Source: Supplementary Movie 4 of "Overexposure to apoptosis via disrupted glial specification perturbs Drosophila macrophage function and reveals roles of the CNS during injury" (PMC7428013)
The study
The authors work with living Drosophila embryos, including repo mutants, in which glia are not properly specified. They examine how macrophages deal with apoptotic cells, move and respond to laser wounds, and they image calcium in different tissues on wounding.

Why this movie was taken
To look at calcium in neurons alone. It shows one stage 15 embryo without the repo mutation (elav-GAL4/w1118;UAS-GCaMP6M/+). elav-GAL4 drives the cytoplasmic calcium sensor GCaMP6M in neurons; the signal is shown in greyscale and is brighter when calcium rises. The embryo was wounded with a pulsed ablation laser, laterally with respect to the ventral midline, and filmed on a spinning disk confocal with a x40 objective. Single panel. The asterisk marks the wound position. The first frame is labelled pre-wound; later frames carry a clock in minutes, with 5.00 min on the last. Scale bar 20 µm. The frame interval is not stated.

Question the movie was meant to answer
Does the calcium signal in neurons change after a laser wound and, if so, where and over what time?

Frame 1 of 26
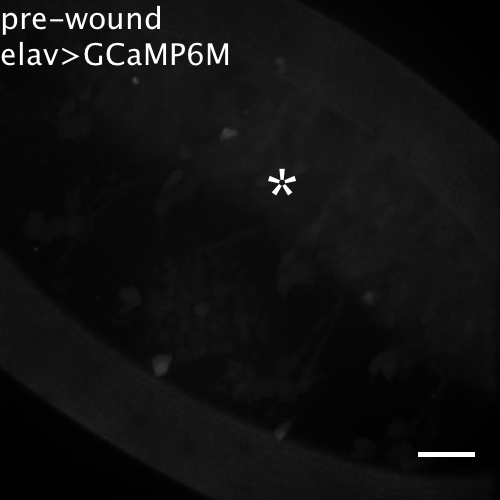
The animal is a living stage 15 embryo, in which the central nervous system and the sensory neurons of the body wall are differentiating and their axons are being laid down. elav-GAL4 puts GCaMP6M mainly in neurons, so epidermis, macrophages and most glia should go largely unreported although they share the same space; ELAV itself is known to appear briefly in some embryonic glia (cited in PMC7583314). A resting neuron keeps its cytosolic calcium very low by pumping it out of the cell and into the ER; opening of membrane channels, release from the ER or a torn membrane would raise it, and the sensor would brighten.

The laser will test whether damage does this to neurons. In the fly embryo's epidermis, wounding triggers an immediate calcium flash that travels through gap junctions over several cell rows (PMC3629559). Whether neurons join such a wave, respond only when hit, or stay quiet is the open question.

Before wounding, most neurons are at low calcium: small clusters of cell bodies, probably peripheral sensory neurons, are barely visible, with faint thin processes that are likely axons. A few isolated cells are brighter, which could reflect higher resting calcium, spontaneous activity or simply more sensor. The intended wound site lies on the lateral edge of a broad, faint band running along the embryo, most likely the ventral nerve cord at rest, and no neuron there is distinctly active.

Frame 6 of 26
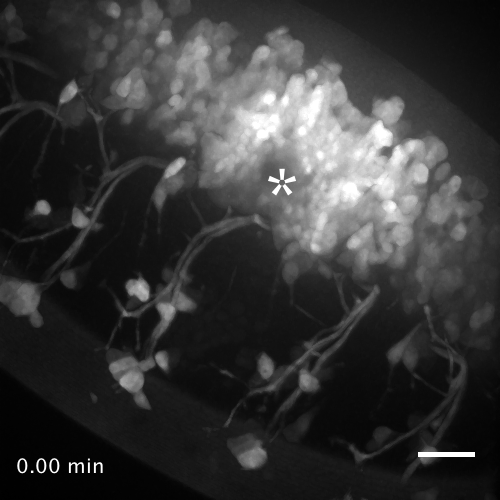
The neurons have responded to the wound with a large calcium rise that extends well beyond the damaged cells. By the first timed frame, GCaMP6M has lit up densely packed cell bodies of the ventral nerve cord, strongest around the wound and weaker farther along it. The laser hit the cord's lateral part.

Segmentally repeated nerves and sensory neurons, some about 100 µm away, have brightened too, which laser hits alone cannot explain. Near the wound, calcium probably floods in through torn membranes, as it does around laser wounds in fly pupal epithelium (PMC8476025). Farther out, axons are a likely route: in the study's companion movie with the sensor in all tissues, the cord's long axon tracts and segmental nerves light up in the first wounded frame well beyond the bright cell bodies. Gap junctions or released ions and transmitters could also recruit neurons, although fly neurons generally become fully excitable only later. The spread was probably already over by this frame, so its route here is unresolved.

The wound centre is dim, probably because lysed neurons lost the cytoplasmic sensor. A focus change may add to the brightening but is unlikely to explain its wound-centred gradient.

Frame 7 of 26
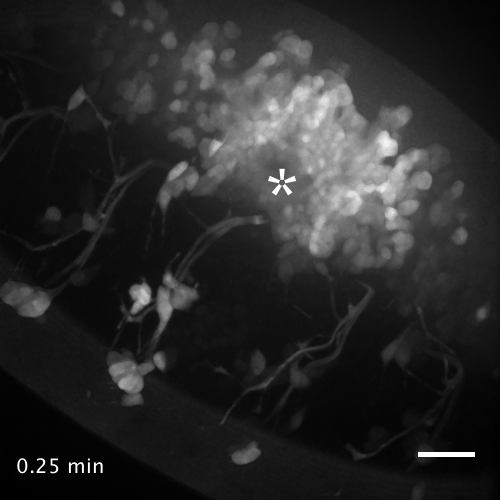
Neurons throughout the cord are already clearing calcium, faster the farther they are from the wound. Within 15 s GCaMP6M loses about 60% of its rise in the outlying cord but only about a quarter around the wound, so the active region shrinks back around the damage. GCaMP6M itself releases calcium within seconds, so this decline probably tracks pumping out of the cell and into the ER once the trigger has passed. Cells next to the wound may recover more slowly because leaky membranes keep admitting calcium.

Recovery is uneven. Sensory neurons in the segment whose nerve runs to the wound stay bright, some slightly brighter, while several single neurons in neighbouring segments fade. That nerve stops short at the wound edge, so its axons may have been cut, giving calcium a sustained way in. However, nerves in neighbouring segments stop just as abruptly near the cord, so it may simply leave focus there. Some distant sensory clusters also persist, so axon injury cannot explain everything. Tissue movement may alter individual cells' brightness, but bleaching alone would not spare particular neurons.

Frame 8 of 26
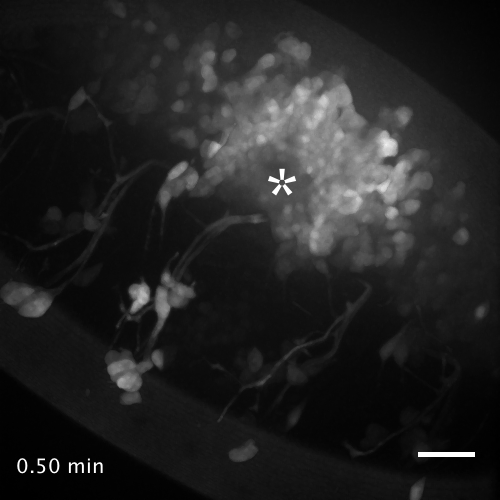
Calcium clearance continues through the second 15 s and remains slower beside the wound than away from it. GCaMP6M falls by about a fifth across the packed cell bodies there and brings the outlying neurons of the cord close to their pre-wound level, so the active region keeps contracting in place, with no new front moving outward. Its breakup into individuals is clearer: a few neurons at the cord's far edge and around the wound stay very bright beside dimming neighbours, probably because their membrane damage, pumping capacity or sensor levels differ.

Axons are dimming while the sensory cell bodies of the wounded segment hold most of their signal; many in neighbouring segments fade. Thin processes have more membrane per volume, so they can probably expel calcium faster. The nerve ending at the wound also fades, including near its tip, while its sensory neurons stay bright. This gives no support to sustained entry through cut axons, although resealing or a focus shift could contribute.

Far from the wound, one isolated neuron at the embryo's margin doubles in brightness while its surroundings dim, a cell-autonomous calcium rise or a change in focus. The nerve tip has not visibly retracted, and the dim wound centre has not clearly enlarged.

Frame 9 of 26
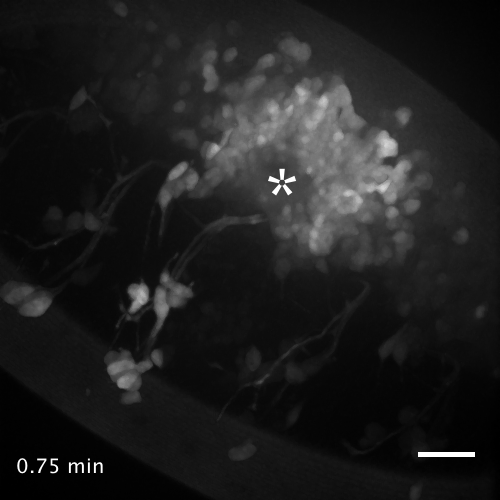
The neurons keep clearing calcium without a second wave, and the gap widens between those that recover and those that stay loaded. GCaMP6M fades to about its pre-wound level in much of the outlying cord, and the axons of neighbouring segments dim further, some now barely visible. Cells this far out were probably triggered only briefly and have intact membranes, so their pumps can restore low calcium.

The packed neurons around the wound dim only modestly, and the brightest at the cord's far edge fall by a similar tenth or so. Sensory cell bodies in the wounded segment hold most of their signal, and their nerve stays brighter than most nerves in neighbouring segments. That keeps axon injury possible as one cause, although a sensory cluster in another segment, dimming only slowly, argues against it as the only one. The isolated neuron at the embryo's margin that had just brightened drops back within 15 s, so its rise was brief.

The dim wound centre stays the same size and the nerve tip beside it shifts by less than 1 µm, giving no sign yet of spreading lysis or clear axon retraction.

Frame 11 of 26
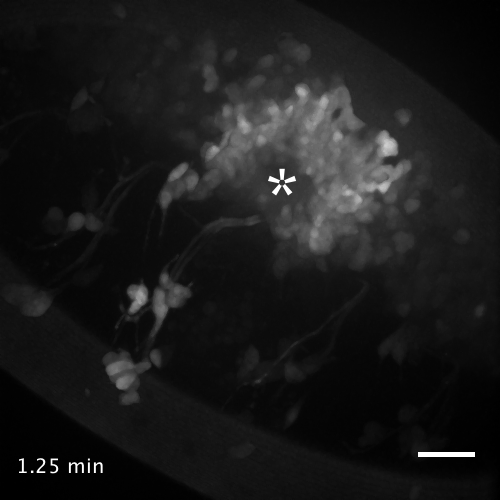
The neurons are still clearing calcium overall, but individual cells now break from the decline. The sensory cluster that had stayed bright in a neighbouring segment loses GCaMP6M signal through both 15 s steps, faster in the second, so about half or less of its rise remains. The sensory neurons of the wounded segment stay brighter, so sustained loading could fit injury to their own nerve, though cut axons remain unproven.

Against this trend, one sensory neuron in a neighbouring segment, about 75 µm from the wound, brightens steadily over these 30 s after having dimmed, and one neuron at the edge of the packed cord group also brightens. Their immediate neighbours do not follow, so these are probably cell-autonomous events, such as store release or delayed entry, rather than a new wave. A shift in focus could also contribute, but the sensory neuron keeps its place and shape.

At the cord's far edge, a gap between bright cells widens steadily, perhaps because cells are rounding or the tissue is pulling. The end of the wounded segment's nerve lies 1–2 µm farther back, but the end of a neighbouring segment's nerve shifts about as much, so this looks like movement of the body wall rather than axon retraction.

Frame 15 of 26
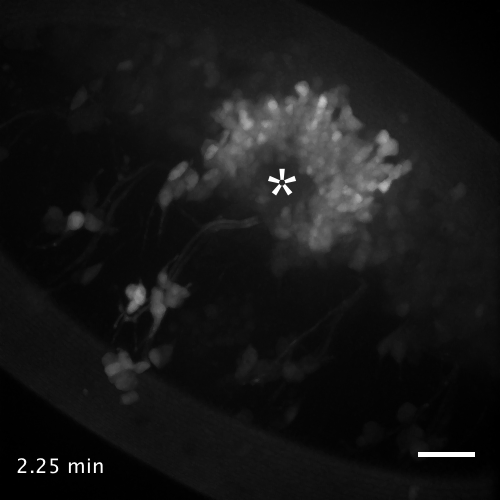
The neurons now separate more clearly into two groups: those that have nearly recovered and a persistent group around the wound. Over this minute GCaMP6M falls close to background in many outlying cord neurons, leaving a sharper domain of packed cells, roughly 70 µm by 55 µm, that dims only slowly. Its decline has two phases: most of the rise was lost in the first minute, and about a third now remains. Distant cells probably received a brief trigger, whereas those nearby may still be admitting calcium through damaged membranes or have impaired pumps. The brightest far-edge neurons also keep dimming, so at least some of the long-lasting load is reversible.

Recovery also reaches the wounded segment. Its nerve and outermost sensory cluster fade, while another small sensory group stays bright; sharing an injured nerve therefore does not impose one time course. In a neighbouring segment, the sensory neuron that had begun to brighten keeps rising beside dim neighbours, a delayed second rise rather than slow recovery. Two isolated neurons more than 80 µm away, one at the embryo's margin and one at the cord's edge, each flash for about one frame at different times, which points to spontaneous, cell-autonomous calcium activity. Some peripheral cells change outline or disappear, so a focus shift may contribute elsewhere.

The nerve tip shifts by less than 1 µm, as its sensory cells do, and the dim centre shows no clear spread of lysis.

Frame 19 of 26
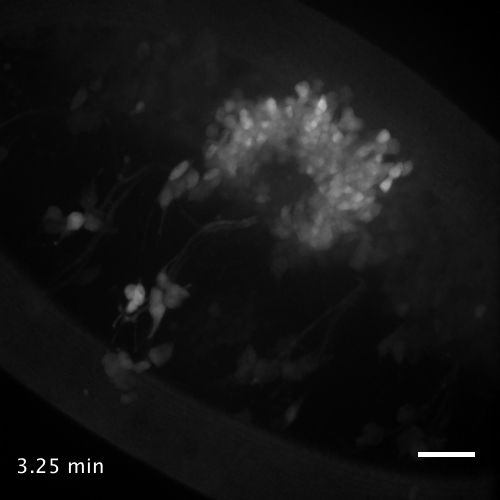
The neurons around the wound have settled into a slow recovery: their calcium stays raised minutes after the distant cells cleared theirs. GCaMP6M falls only slightly across the packed cord neurons, and the domain nearly keeps its outline. At the far edge, one neuron that had been among the brightest loses most of its remaining signal over the minute while the cell touching it hardly changes. The load therefore looks like a property of individual cells, probably set by how leaky each membrane is or how well its pumps work, though a cell that loses its sensor by lysis, or leaves focus, would also fade.

With the asterisk gone, the wound core is a dim gap, roughly 20 µm across, with a stable rim. That fits neurons destroyed at the hit rather than progressive lysis, though silent survivors would also be dark.

The outermost sensory cluster of the wounded segment dims further while its small bright neighbour persists, and the nerve tip shifts by only about 1 µm. The late-rising sensory neuron in the neighbouring segment has levelled off. A few isolated neurons far from the wound brighten without their neighbours: the same cells at the embryo's margin and the cord's edge pulse again, while a third, about 60 µm from the wound, stays brighter. This is probably spontaneous activity; no second wave follows.

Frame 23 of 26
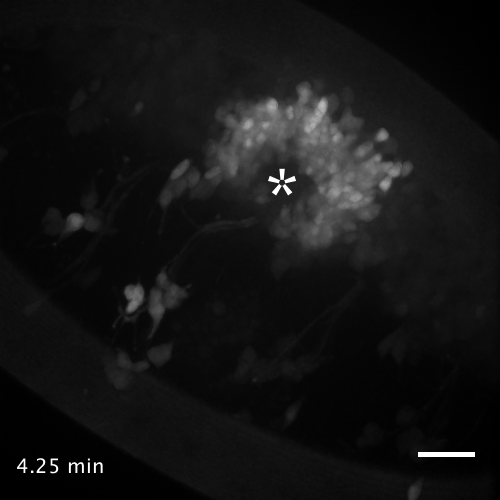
The neurons around the wound are still unloading calcium, but so slowly that a minute brings only a slight dimming. GCaMP6M fades a little across the packed cord cells, including the brightest remaining far-edge ones, while the domain stays the same size. Calcium entry and removal are probably close to balanced in these cells, with pumps gaining slowly as leaks reseal, although bleaching could account for so small a uniform loss. In the wounded segment, the outermost sensory cluster and the nerve fade further, and its bright neighbour loses little.

Outside this domain, isolated neurons change independently. The one at the embryo's margin, about 120 µm from the wound, brightens again within the last 15 s, after quiet intervals since its earlier pulses, and one in the cord about 60 µm from the wound, bright a minute ago, slowly fades, without matching changes in their neighbours. Repeated pulses from a cell that keeps its place and shape favour cell-autonomous calcium activity over a returning wave or a drift through focus.

The wound core neither closes nor spreads, and the nerve tip shifts by less than 1 µm, so the damage appears to have been set early.

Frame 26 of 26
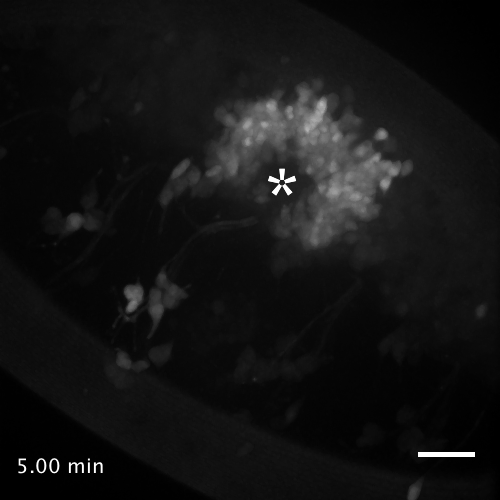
The neurons around the wound end the movie still loaded with calcium. Over these 45 s GCaMP6M barely changes across the packed cord cells, and the domain and dark core keep their outlines. Their calcium entry and removal therefore remain nearly balanced, probably through residual leaks or weakened pumps, and five minutes is too short to show whether they recover or die.

Elsewhere, single neurons follow their own time courses. The sensory neuron in a neighbouring segment that had brightened late now dims steadily, so its load was reversible without visible loss of the cell. The neuron at the cord's edge roughly 85 µm from the wound brightens again over the first 30 s and then holds, the one at the embryo's margin pulses up, down and up again, and one cell in the wounded segment's outermost sensory cluster brightens over the last 30 s. Their neighbours do not follow, which again suggests cell-autonomous activity, although the cell in that shifting cluster could be entering focus.

Neurons thus respond with a fast, widespread rise, rapid distant clearance and persistent local loading. With only neurons reported, the signal that recruits distant cells remains unknown.

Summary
Neurons normally hold cytosolic calcium low by pumping it out of the cell and into the ER. Before wounding, GCaMP6M is faint in nearly all of them. By 0 min the laser wound has raised calcium across the nearby ventral nerve cord and in sensory neurons and nerves of several segments, some about 100 µm away.

All parts of the cord then clear calcium, but at different speeds. Outlying cord neurons lose more than half of the rise within 15 s and are near their pre-wound level by about 0.75 min; most axons follow, so the active region shrinks back around the wound. Neurons near the wound lose about half in 45 s, then slow sharply. By 2.25 min a domain about 70 µm by 55 µm remains, still near 30% of its initial rise at 5 min. There calcium entry, probably through damaged membranes, seems nearly balanced by removal.

The dark core, roughly 20 µm across, neither closes nor clearly spreads, which fits neurons lost at the hit. Some sensory neurons stay bright for minutes, one brightens a second time from about 1 min, and isolated distant cells pulse repeatedly. No second wave appears.

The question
Yes, neuronal calcium changes after the wound. It rises widely by 0 min (frame 6, against frame 1). Most distant cord neurons recover within about 1 min (frames 7 to 11), distant sensory neurons more variably, while neurons around the wound remain raised to 5 min (frames 19 and 26).

The movie clearly answers where calcium is raised and how it declines. It answers the onset only partly: the rise was already at its widest by the first timed frame, so its speed and route are unseen. A companion movie with the sensor in all tissues shows axon tracts and nerves lit far beyond the bright cell bodies at that time, which makes axons a likely route. Tissue position also differs between the pre-wound and wounded views, which limits cell-by-cell baselines. One embryo, without an unwounded control, cannot show variability or identify the recruiting signal.

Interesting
1. The persistent domain is about three times as wide as the dark core, with a fairly sharp outer limit. In fly pupal epithelium, a laser wound leaves a ring of surviving cells with torn, calcium-admitting membranes outside the destroyed centre (PMC8476025), and the same may hold here; a lasting local signal is the alternative. I am confident of the pattern, not the cause. A membrane-impermeant dye added at wounding, followed by hours of imaging with a death reporter, would test leakage and fate.

2. In the wounded segment, a small sensory group stays bright while the outermost cluster fades, although both appear to use the same nerve. Sensory types may differ in axon injury, calcium handling or sensor level, and part of the cluster's fading may be loss of focus. The nerve's abrupt end does not prove it was cut, since neighbouring nerves end similarly and shift about as much. I am moderately sure the difference is real. Subtype markers, a calcium-insensitive reference and severing the nerve alone would separate these.

3. Two isolated neurons, about 85 and 120 µm from the wound, pulse repeatedly and out of step with each other from the first minutes to the end, while their surroundings stay flat. Because they keep their place and shape, I am fairly confident these are real calcium events; whether they are spontaneous or follow the wound is unknown, though a few isolated bright cells were present before it. Fast volumetric imaging of unwounded embryos, with and without sodium channel block, would test it.

